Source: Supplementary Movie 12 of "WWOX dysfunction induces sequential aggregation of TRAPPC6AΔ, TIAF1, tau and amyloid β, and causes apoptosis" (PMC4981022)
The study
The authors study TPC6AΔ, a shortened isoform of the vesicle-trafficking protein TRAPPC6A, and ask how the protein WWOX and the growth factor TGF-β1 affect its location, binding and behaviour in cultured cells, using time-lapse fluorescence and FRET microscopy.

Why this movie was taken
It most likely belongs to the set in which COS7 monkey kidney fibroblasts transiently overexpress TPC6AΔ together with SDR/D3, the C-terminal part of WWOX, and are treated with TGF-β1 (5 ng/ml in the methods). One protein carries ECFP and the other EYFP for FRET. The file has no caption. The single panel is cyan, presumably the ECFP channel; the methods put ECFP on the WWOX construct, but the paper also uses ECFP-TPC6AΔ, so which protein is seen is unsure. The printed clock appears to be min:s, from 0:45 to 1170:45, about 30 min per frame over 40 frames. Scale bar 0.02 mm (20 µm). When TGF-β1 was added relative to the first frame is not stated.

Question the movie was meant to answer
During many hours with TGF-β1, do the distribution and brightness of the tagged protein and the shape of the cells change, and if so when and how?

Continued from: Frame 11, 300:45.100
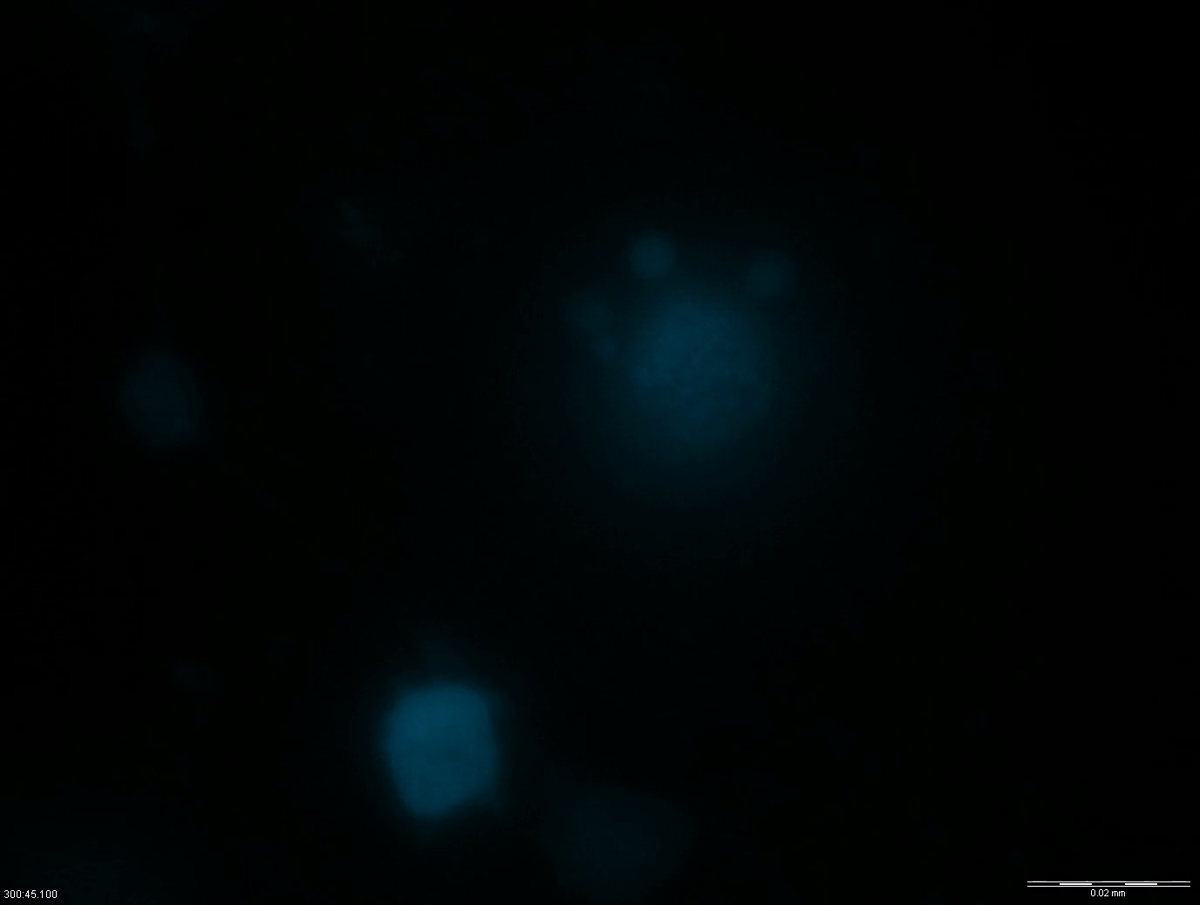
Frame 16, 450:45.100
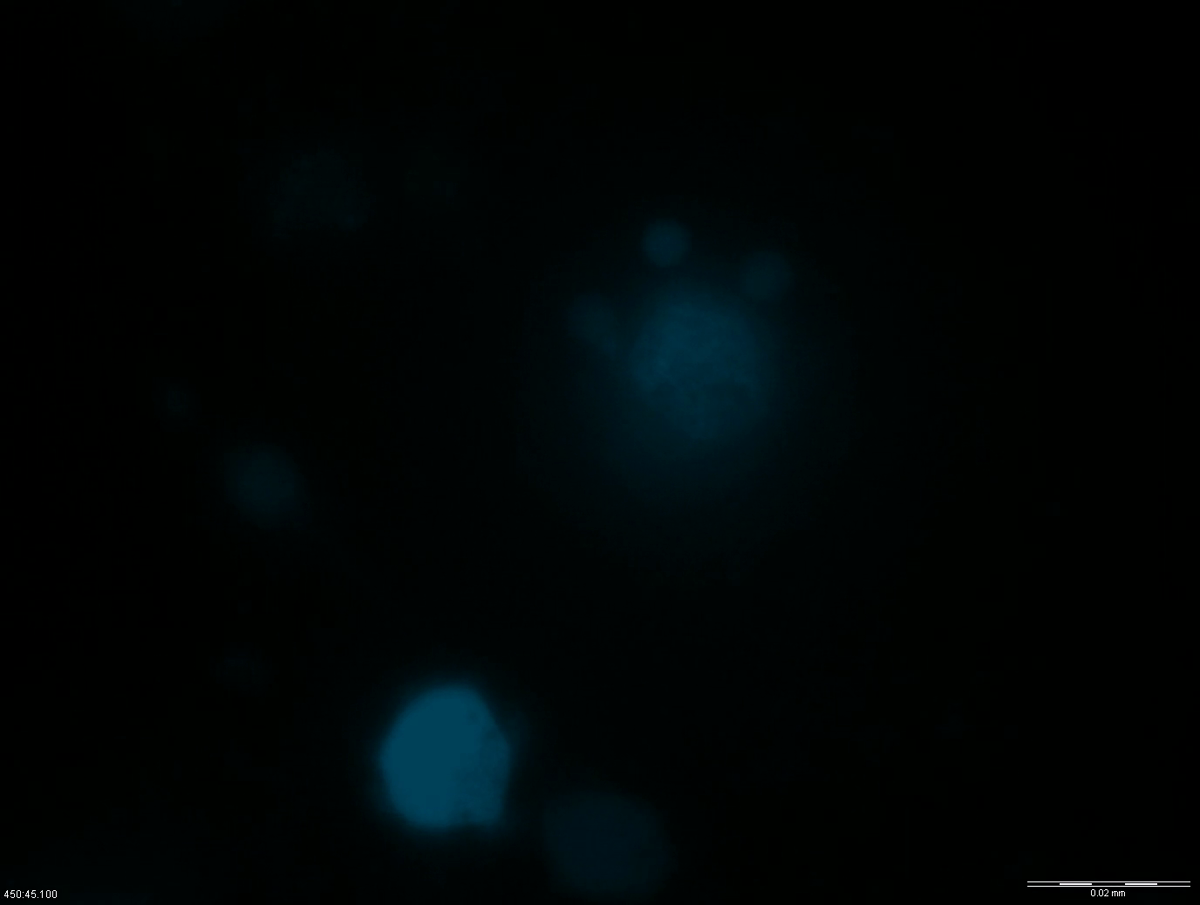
The dead central COS7 cell is now an inert remnant: after its abrupt loss of signal, the mottled body and main round blebs barely change for 150 minutes, apart from one bleb shifting about 2 µm. The remaining tagged protein is therefore probably bound, aggregated or trapped. This supports a brief membrane failure over continuing proteolysis, and the persistence makes defocus a weaker explanation.

The bright lower neighbour remains alive-looking and is accumulating tagged protein. Its summed signal rises by at least 30% with little change in footprint, which thickening alone would not produce, and the other tagged protein (Supplementary Movie 13) nearly doubles, so synthesis is probably outrunning loss. Its edge becomes angular, develops a notch, stretches and then rounds again, reaching about 16 by 18 µm, probably through uneven cortical contraction and small protrusions; small bodies clustered against it in transmitted light (Movie 14) may also press into it. Small dark spots along one side may be vacuoles or organelles excluding the protein; they do not by themselves indicate death.

A small dim cell body moves about 16 µm, mostly in the last 30 minutes, toward the bright neighbour. It moves along a thin straight process that reaches that neighbour in transmitted light, so it is probably being drawn along a taut process, and it leaves a faint spot of trailing cytoplasm behind. Death has not spread beyond one of the cells followed.

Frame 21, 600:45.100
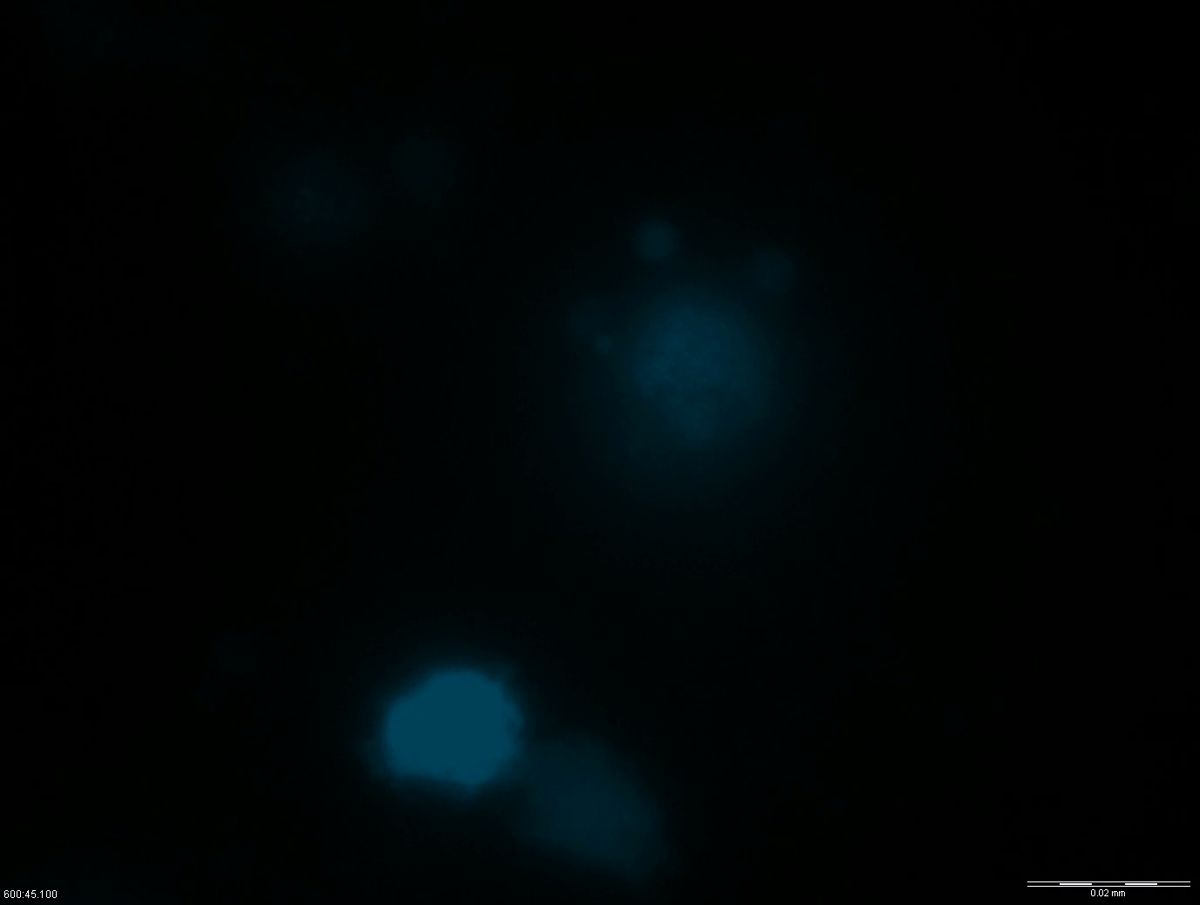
The bright lower neighbour remains alive-looking and keeps remodelling its edge without spreading. It passes from oval to lobed, then to a wedge by 540:45, a polygon by 570:45, and ends compact, about 17 by 15 µm, with a finely scalloped margin. Shifting cortical contraction against a few adhesions probably drives this. The scallops could be small blebs or retracting protrusions, but the cell holds its signal, so they do not establish death. The dark spots fade as clipping spreads; the other tagged protein (Supplementary Movie 13) rises by about a third in this cell, so added protein is the likelier reason.

The dim cell beside it elongates and closes the gap, touching or overlapping it by 570:45, probably by crawling.

The smaller dim body, tethered to the bright cell by a thin process, reaches its side by 480:45, about 43 µm in 30 minutes. Transmitted light (Movie 14) shows the same granular body there with the process gone, so it was probably reeled in as the taut process recoiled or shortened; that is much faster than fibroblast crawling. It is no longer visible by 510:45, perhaps detached.

The dead remnant keeps its mottled core while its blebs fade slightly, consistent with slow leakage or bleaching.

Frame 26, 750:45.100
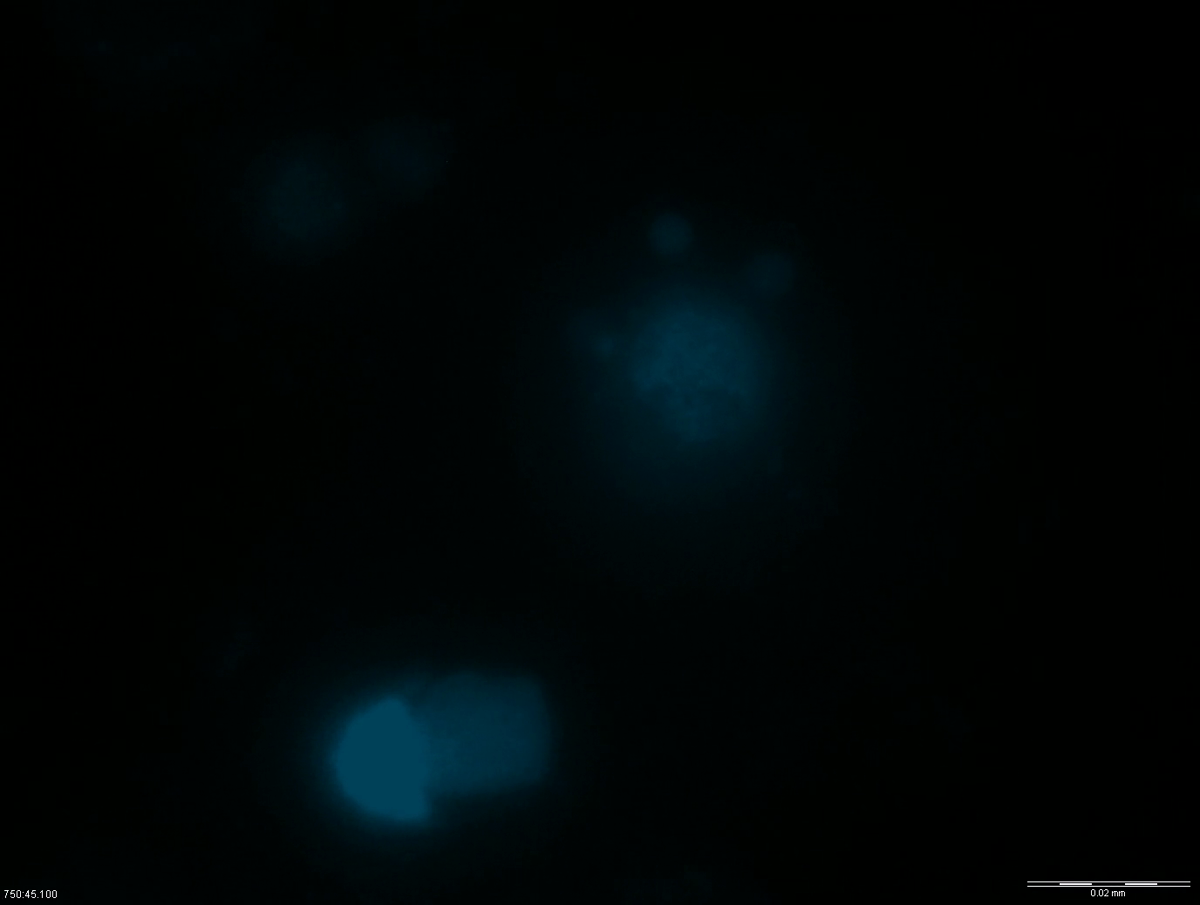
The two living lower cells press together into a tight pair. The dim cell indents the bright one by 660:45, and by 720:45 their border is almost straight, leaving the bright cell half-moon shaped at 750:45. Mutual pressure, perhaps with adhesion, probably flattens this contact, although one cell lying over the other could also make a sharp border. The tagged protein keeps its step in level across it, which argues against cell fusion.

The dim cell moves about 15 µm toward and alongside its partner, while the bright cell ends about 10 µm away, on its far side. The pair also swings round in the last 30 minutes, consistent with crawling and pushing, though loosely attached cells could turn passively. The bright cell's visible body narrows to about 12 by 15 µm, through contraction or concealment rather than proven volume loss; it remains clipped, without leakage. The dim cell also becomes more compact and somewhat brighter, perhaps from thickening or its neighbour's glow.

The dead remnant barely changes, so the retained protein is stable.

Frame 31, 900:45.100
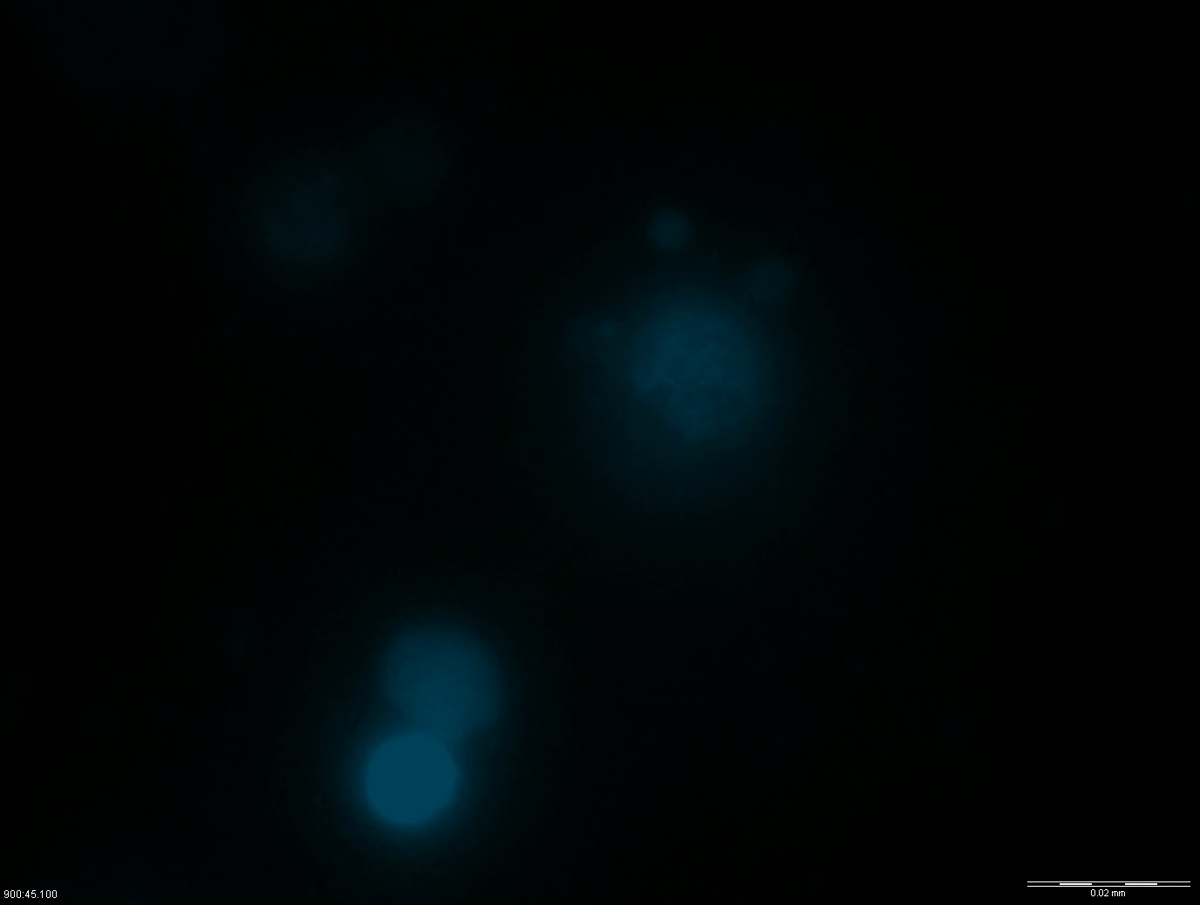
The bright lower cell contracts into a near-sphere and its contact with the dim partner shrinks. It first broadens into an angular wedge, about 17 by 15 µm at 780:45, then compacts unevenly to about 11.5 µm across by 900:45, with its corners and edge irregularities gone. Cortical actomyosin tension, with few adhesions left to pull against it, probably drives this. The outline is now almost fully exposed, so concealment can't explain its small size; greater height or water loss could.

This resembles the central cell's sphere before blebbing, and may be early death, but the tagged protein remains clipped without leakage or clear blebs. Mitotic rounding also remains possible.

The dim cell rounds too, to about 14–15 µm, and brightens modestly, probably from thickening. Their broad border becomes a narrow neck, which makes strong adhesion less likely, while the pair swings roughly 60°, through crawling or passive turning of loosened cells. The dead remnant barely changes.

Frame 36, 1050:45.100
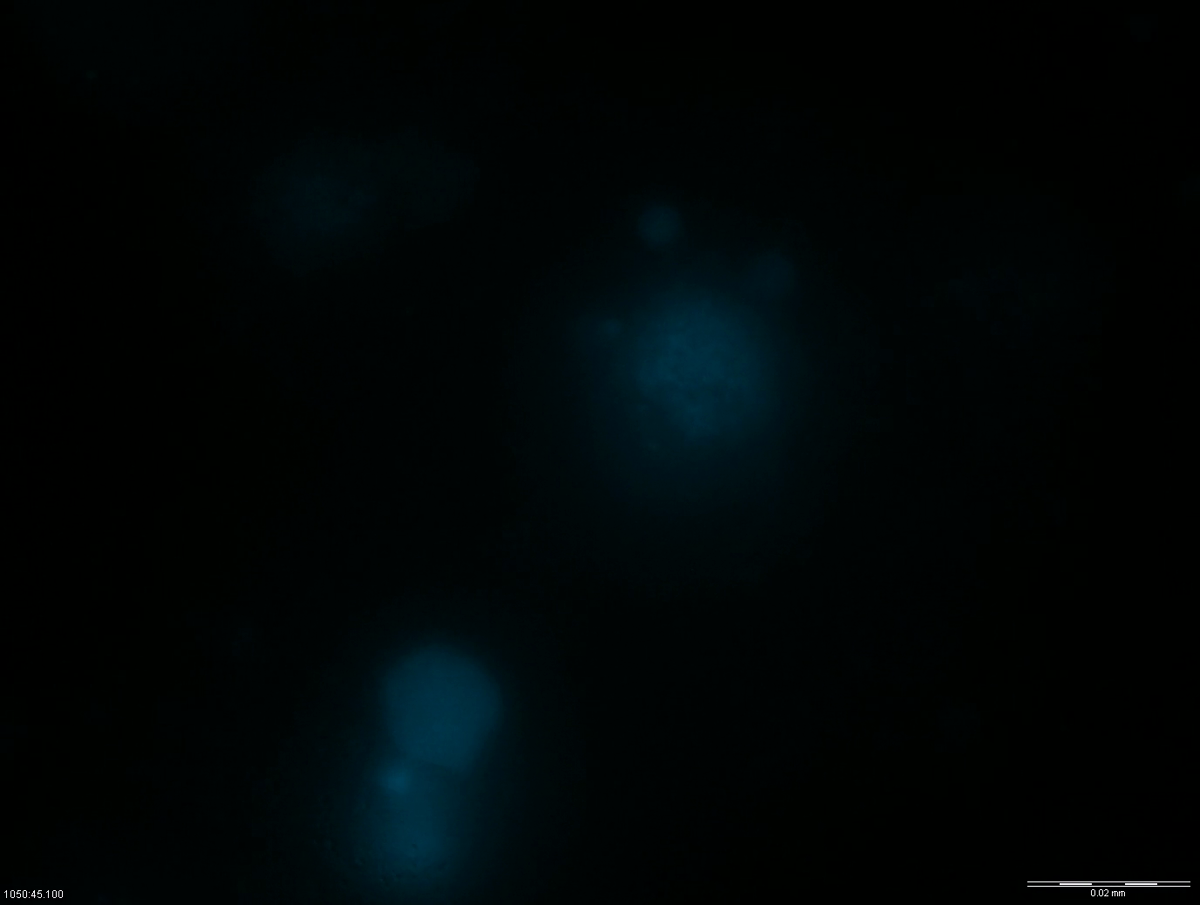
The bright lower COS7 cell now blebs and breaks up, about 12.5 hours after the central cell did. Its sphere first deforms, with a small point at 960:45 and a teardrop tapering toward its partner at 990:45. By 1020:45 it is irregularly lobed but still largely clipped, probably because cytoplasmic pressure is pushing blebs through a weakened cortex. By 1050:45 the clipped signal has given way to a blurred body and one brighter spot, about 4 µm across, perhaps a sealed bleb or trapped aggregate.

This is unlike the central cell's lysis. Transmitted light (Supplementary Movie 14) shows a thick, lobed body lifted out of focus, not a flat ghost, and the other tagged protein (Movie 13) loses only about a quarter of its summed signal in this step. Partial leakage is possible, but fragmentation with much protein retained fits apoptosis better, and mitotic rounding looks unlikely here.

The dim partner separates at 1020:45, then abuts the dying cell while keeping its signal, which argues against spreading leakage. Weak expression is no full protection: in transmitted light, one of a pair of very dim cells up and to the left of the central remnant breaks into blebs by 960:45, though its faint tagged protein persists. Expression-dependent toxicity, TGF-β1 and culture or light stress cannot be separated without controls.

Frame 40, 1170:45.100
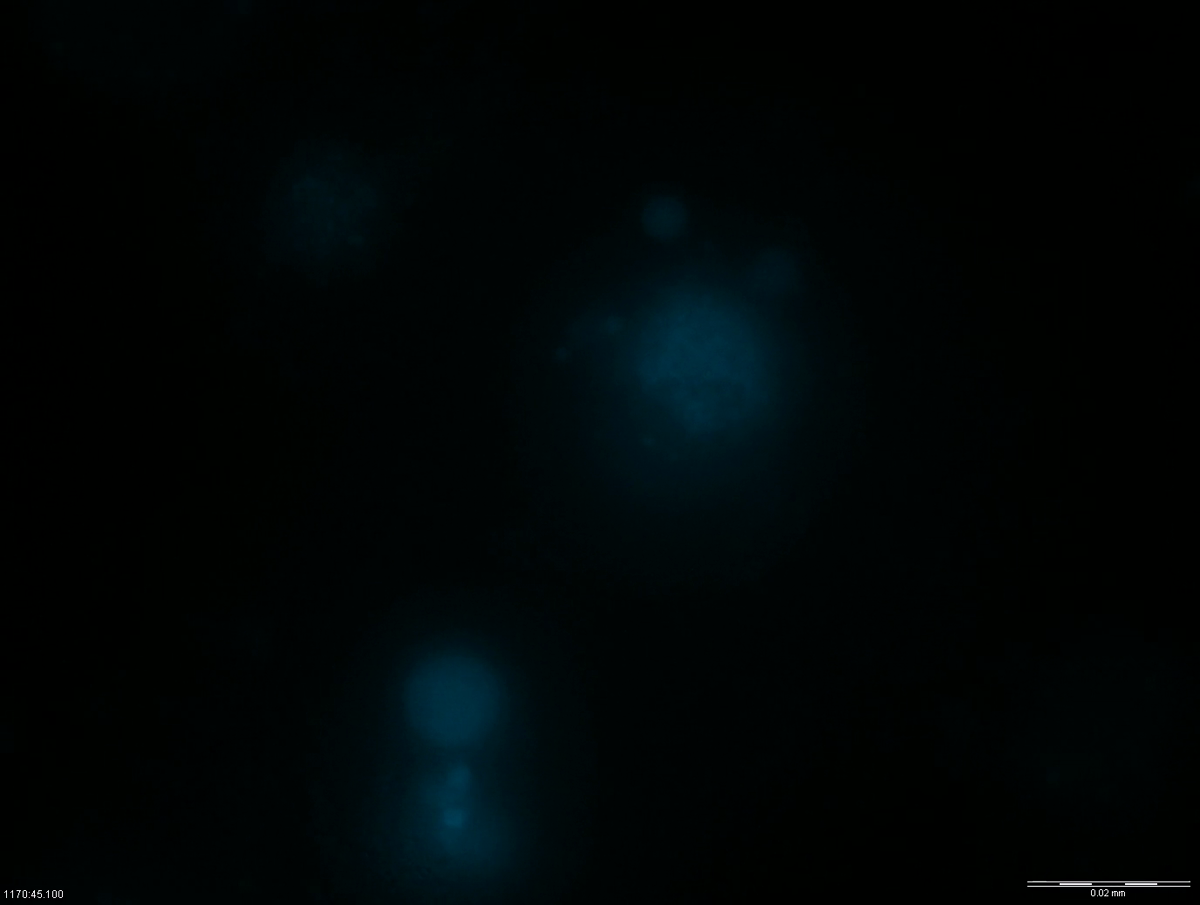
The surviving lower partner now contracts into a smooth sphere, narrowing from about 14 to 12 or 13 µm, mostly between 1110:45 and 1140:45, and losing its blunt tip against its dying neighbour. Cortical tension with little adhesion probably drives this. Its brightness falls only slightly, which bleaching, some lost protein or less glow from its neighbour could explain. Both brighter cells passed through such a sphere before blebbing, so this may precede death, but no blebs or abrupt leakage appear.

The dying neighbour keeps reorganising: one spot fades, brighter lobes emerge and briefly clip again at 1140:45, and two compact spots remain. It therefore still holds much of its tagged protein, probably in fragments or sealed blebs shifting and turning through focus, and defocus explains much of the dimming at 1050:45. The central remnant barely changes.

A very dim cell up and to the left of the remnant loses its faint signal by about 1080:45. Transmitted light (Supplementary Movie 14) shows it swelling and then thinning to a pale ghost, so it lyses despite weak expression.

Across the movie, rounding preceded blebbing by hours in both bright cells; a single channel without controls cannot assign this to TGF-β1 or reveal partner binding.

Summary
COS7 fibroblasts stay spread when adhesions resist the pull of cortical actomyosin. Here that balance failed, and cells later died. The central cell, spread at 0:45, withdrew its extensions by 60:45 and became a near-sphere by 240:45. It blebbed at 270:45 and lost at least a third of its signal by 300:45, when transmitted light of the same field (Supplementary Movie 14) shows a flat ghost, so its membrane probably ruptured. A mottled remnant then persisted almost unchanged for 14.5 hours.

The lower neighbour also contracted early, but kept remodelling its edge for hours while it accumulated tagged protein up to clipping. It pressed against a dim partner (660:45–750:45), became a near-sphere by 900:45, turned lobed at 1020:45 and broke into lobes and spots from 1050:45. It stayed thick and still held much of its protein, so it did not simply lyse. The partner rounded by 1140:45 and kept its protein to 1170:45. Two very dim cells also died: one fragmented by 960:45 in transmitted light, and one lost its signal and lysed by about 1080:45.

Rounding preceded blebbing by hours in both bright cells. A dark nucleus in the other tagged protein (Movie 13) argues against early mitotic rounding. The lower cell fits apoptosis; the central cell fits apoptosis ending in secondary necrosis, or primary lytic death.

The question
Partly answered. Cell shape changes clearly: the central cell rounds between 0:45 and 60:45, blebs at 270:45 and has leaked by 300:45; the lower cell becomes lobed and fragments at 1020:45–1050:45. Brightness changes too. The lower cell's summed signal rises by about 70% from 60:45 to 360:45 with little change in footprint, so protein accumulates and thickening alone is not enough. The central cell's signal falls abruptly; the lower cell's fall is partly defocus, since its lobes clip again at 1140:45. Distribution is only partly resolved: protein is concentrated centrally at 0:45 and left as mottled residue or spots later, but clipping hides movement between nucleus and cytoplasm before then. The partner in Movie 13 is different, cytoplasmic with small puncta around a dark nucleus. The movie cannot assign these changes to TGF-β1, because its addition time is unknown and no control is shown. Transmitted light also shows particle clumps increasing severalfold around the cells during the first 60–90 minutes, a possible sign of disturbed culture conditions. One channel cannot identify the protein or report binding.

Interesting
First, the central remnant keeps a mottled pool of tagged protein from 300:45 to 1170:45. This may be bound or aggregated protein, or protein trapped in sealed compartments. Its persistence is clear; its nature is uncertain. Photobleaching recovery, detergent extraction and organelle markers, with ECFP alone as a control, would separate these.

Second, death did not follow expression level neatly. The brightest cell died first, but two very dim cells died while the brighter partner still held its protein. A stress shared by the field, with expression adding to it at most, is a fair guess. No-TGF-β1, single-construct, untransfected and light-exposure controls would test it.

Third, the central cell bleb and lysis fall 4.5–5 h into the record. A commentary from the same group says TGF-β1 raises TPC6AΔ–WWOX binding to a maximum at 4.5–5 h, followed by dissociation [PMC4650446]. If TGF-β1 went in near the first frame, a FRET fall in such a cell could reflect leakage, not true dissociation. This is speculative; scoring FRET only in cells that transmitted light shows intact would test it.

Fourth, the lower cell survived about 16 hours after its early contraction, whereas the central cell leaked within about four. Rounding may therefore not commit a cell to death. Caspase and membrane-permeability reporters, adhesion imaging, and caspase or ROCK inhibitors would test this.

